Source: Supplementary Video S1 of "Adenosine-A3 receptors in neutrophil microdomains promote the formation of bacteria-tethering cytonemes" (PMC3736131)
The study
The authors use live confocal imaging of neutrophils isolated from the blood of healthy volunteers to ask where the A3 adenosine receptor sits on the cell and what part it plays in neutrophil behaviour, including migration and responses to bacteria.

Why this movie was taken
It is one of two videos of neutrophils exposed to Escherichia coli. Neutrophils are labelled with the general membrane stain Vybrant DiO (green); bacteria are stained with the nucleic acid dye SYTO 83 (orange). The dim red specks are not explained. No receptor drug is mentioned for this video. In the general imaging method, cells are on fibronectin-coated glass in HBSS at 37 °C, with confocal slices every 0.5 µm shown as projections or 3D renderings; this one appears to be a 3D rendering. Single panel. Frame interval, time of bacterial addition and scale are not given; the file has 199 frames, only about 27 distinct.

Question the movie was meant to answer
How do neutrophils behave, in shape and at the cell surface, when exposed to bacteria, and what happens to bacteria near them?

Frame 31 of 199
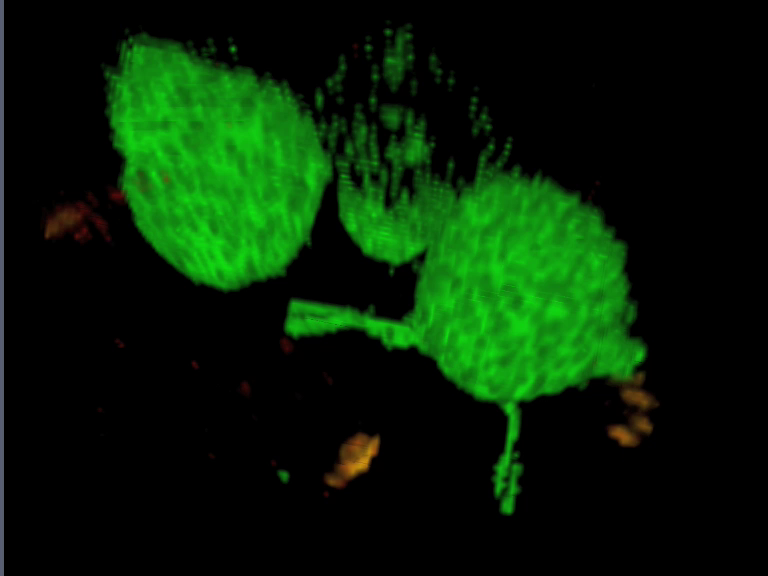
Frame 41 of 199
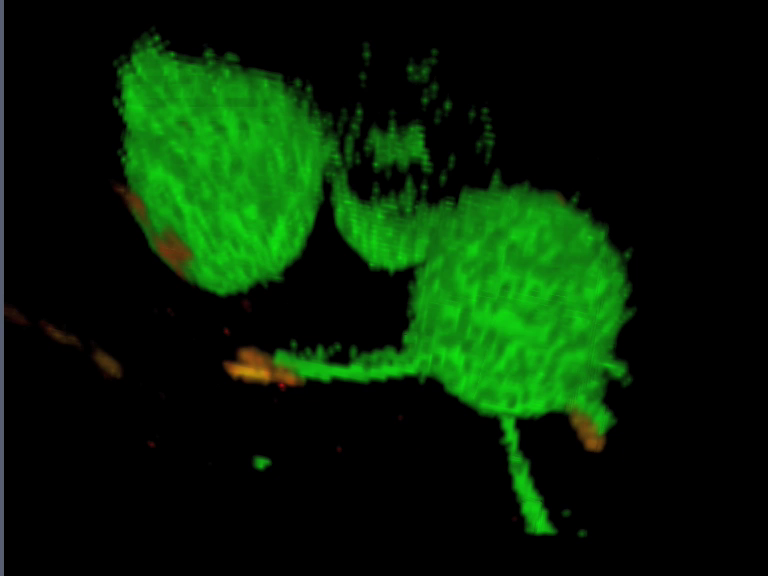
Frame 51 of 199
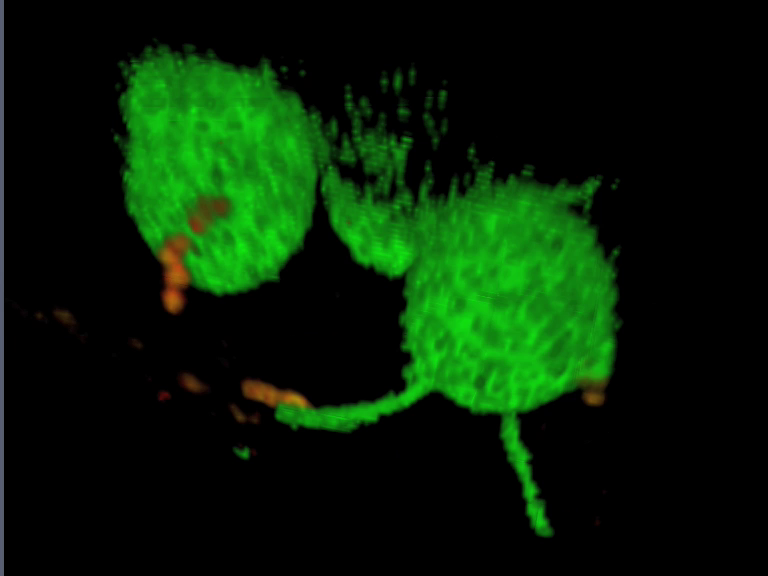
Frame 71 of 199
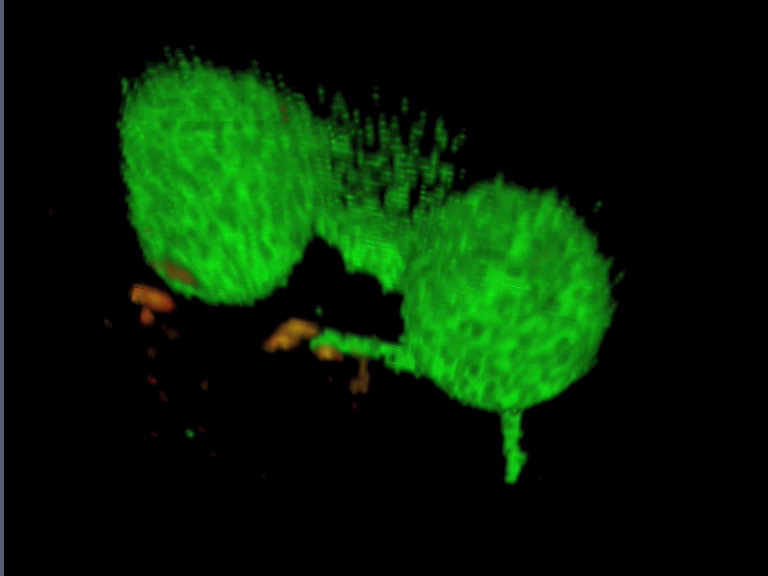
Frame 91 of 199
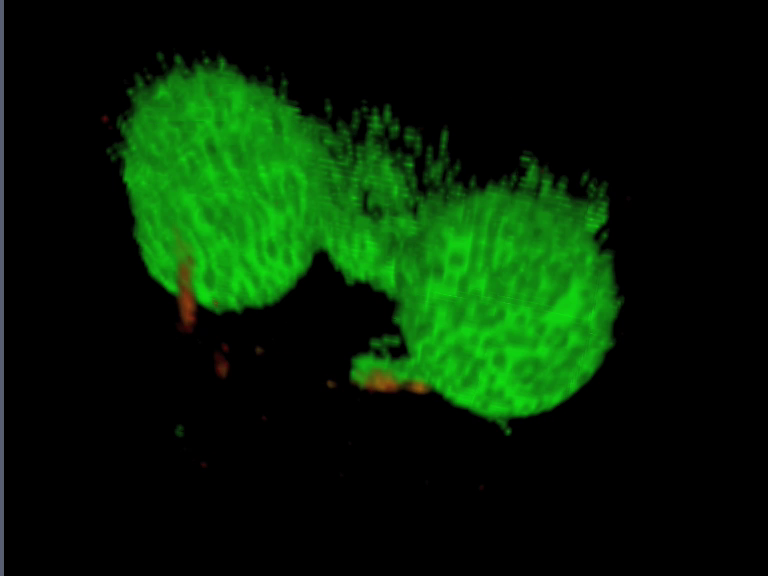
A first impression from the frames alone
Two separate processes, only one visibly loaded, retract over the same interval. Seen: both are long at 51-61, both are clearly shorter at 71-83, and by 91 one is a stub and the other nearly gone. At 83 the underside process is a short cone. Inference: a cell-wide switch in membrane tension, contractility or membrane demand may retract all processes, perhaps triggered by bacterial contact at one of them. This would differ from retraction controlled locally by each cargo.

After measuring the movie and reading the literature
Two neutrophil arms shorten together, one carrying bacteria
In one human neutrophil in one movie, two long arms, one holding bacteria and one with none visible, shortened over the same few time points, but a single pair cannot tell a shared signal from two retractions that happened to overlap.

Neutrophils near bacteria put out long thin arms, called cytonemes, that touch bacteria and draw them in. The question was whether one cell withdraws its arms together when one makes a catch. The tests that would settle it, many cells aligned to the moment of capture and a readout of tension or contractility, cannot be run on these movies. What follows is one pair of arms on one cell.

The sight itself is real. One arm, on the side, has bacteria at its tip; the other points down and shows none. The file holds 20 distinct time points. At frames 55, 65, 75, 85 and 95 the loaded arm measures 149, 139, 86, 62 and 59 pixels, and the other 134, 117, 68, 26 and 15. The shared peak and shared largest loss hold at four brightness thresholds. The cell edge hardly moves, and the lower arm ends as a cone, then a nub. That is retraction, not drift.

One doubt concerns the lower arm at its longest. Its tip lies close to what may be the sloping edge of the imaged volume. The slope of the tip does not match that edge, so cutting is possible but not shown. If it was cut, its peak length and the start of shortening are uncertain, and an empty tip is known only from frame 75.

Other behaviour of this cell speaks against tight common control. The arms grew at different times, and later long and short arms coexist. A third, short protrusion touched a bacterium and was gone by frame 65, while both arms were long. In Video S2, arms on two cells withdraw at different times, one without clear cargo. Neither of the two other movies repeats the pairing. Under a crude null, starts within one time point arise about 17% of the time.

On the other side, the matching steps are striking, and the third protrusion left only one or two time points earlier, so one staggered event remains possible. The authors state that tension builds in all cytonemes of a cell in Video S3 and propose a common motor or sensory complex. There the pulled arms hold bacteria fixed to the glass; withdrawal of an empty arm would extend the idea. Membrane tension is a known long-range inhibitor of neutrophil protrusion.

My judgement: an unreported example, n = 1, of an idea the paper already offers. Overlap of two ordinary retractions is more likely than a cell-wide switch; the cause is untested.

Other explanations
1. Cell-wide control by contractility, membrane tension or a shared sensor (about 30%). For: matched steps; the authors infer a common motor/sensory complex from S3; in S3 the loop area falls from about 7,500 to 2,700 px between frames 43 and 73, near the time the other cytoneme reaches its cluster; membrane tension is a known long-range inhibitor of neutrophil protrusion. Against: third protrusion lost earlier; growth and regrowth not synchronous; S3 processes hold fixed bacteria, so shared tension there is not recall of an empty process; the S3 loop mask read zero at frames 20, 50 and 65 and drifted before capture (4,315 at 4, 4,555 at 58), so timing there is rough.
2. The underside process had unseen cargo at 45-65 and lost or released it (about 7%). For: tip near a possible volume edge. Against: no orange at 75-95; tip slopes do not fit the edge.
3. Pure clipping or depth shift (about 3%). Against: steady cell outline, tapering tip well inside the edge, bacteria moving in with the other process.

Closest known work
Nearest: PMC3736131 (opened; source). Same: simultaneous tension in all cytonemes of one neutrophil and a proposed common motor. Different: those are attached to fixed H. pylori; here one process shows no cargo and is lost. What is left as new is one unreported example with an apparently empty process.
PMC4900667 (passages read): neutrophil membrane tension as a long-range inhibitor of protrusion; not cytoneme retraction.
PMC7933413 (passages read): synchronised retraction of granulosa-cell filopodia after EGF receptor signalling; other cells, over hours.
PMC6689027 (passages read): growth and retraction of unattached filopodia in HeLa cells, so retraction without cargo is ordinary. It cites Romero 2012 (tip-controlled retraction), not opened.
PMC7014225 (passages read): review of neutrophil cytonemes; nothing on coordinated retraction in those passages.
PMC3791455 (abstract only): macrophage filopodia and surface-bound E. coli.

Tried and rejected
Whole-cell drift as the cause: rejected, the cell edge is steady. Green debris as a drift control: detected at too few time points. Volume-edge clipping: I first read it as probable; the tip-slope test did not support it, so it is now only possible. Automatic tracing of S2 processes failed where the mask broke, so S2 is by eye. S3 loop area fails at three time points. Matching Fig. 4A to S1 for a time scale was not achieved, so no rates are given.

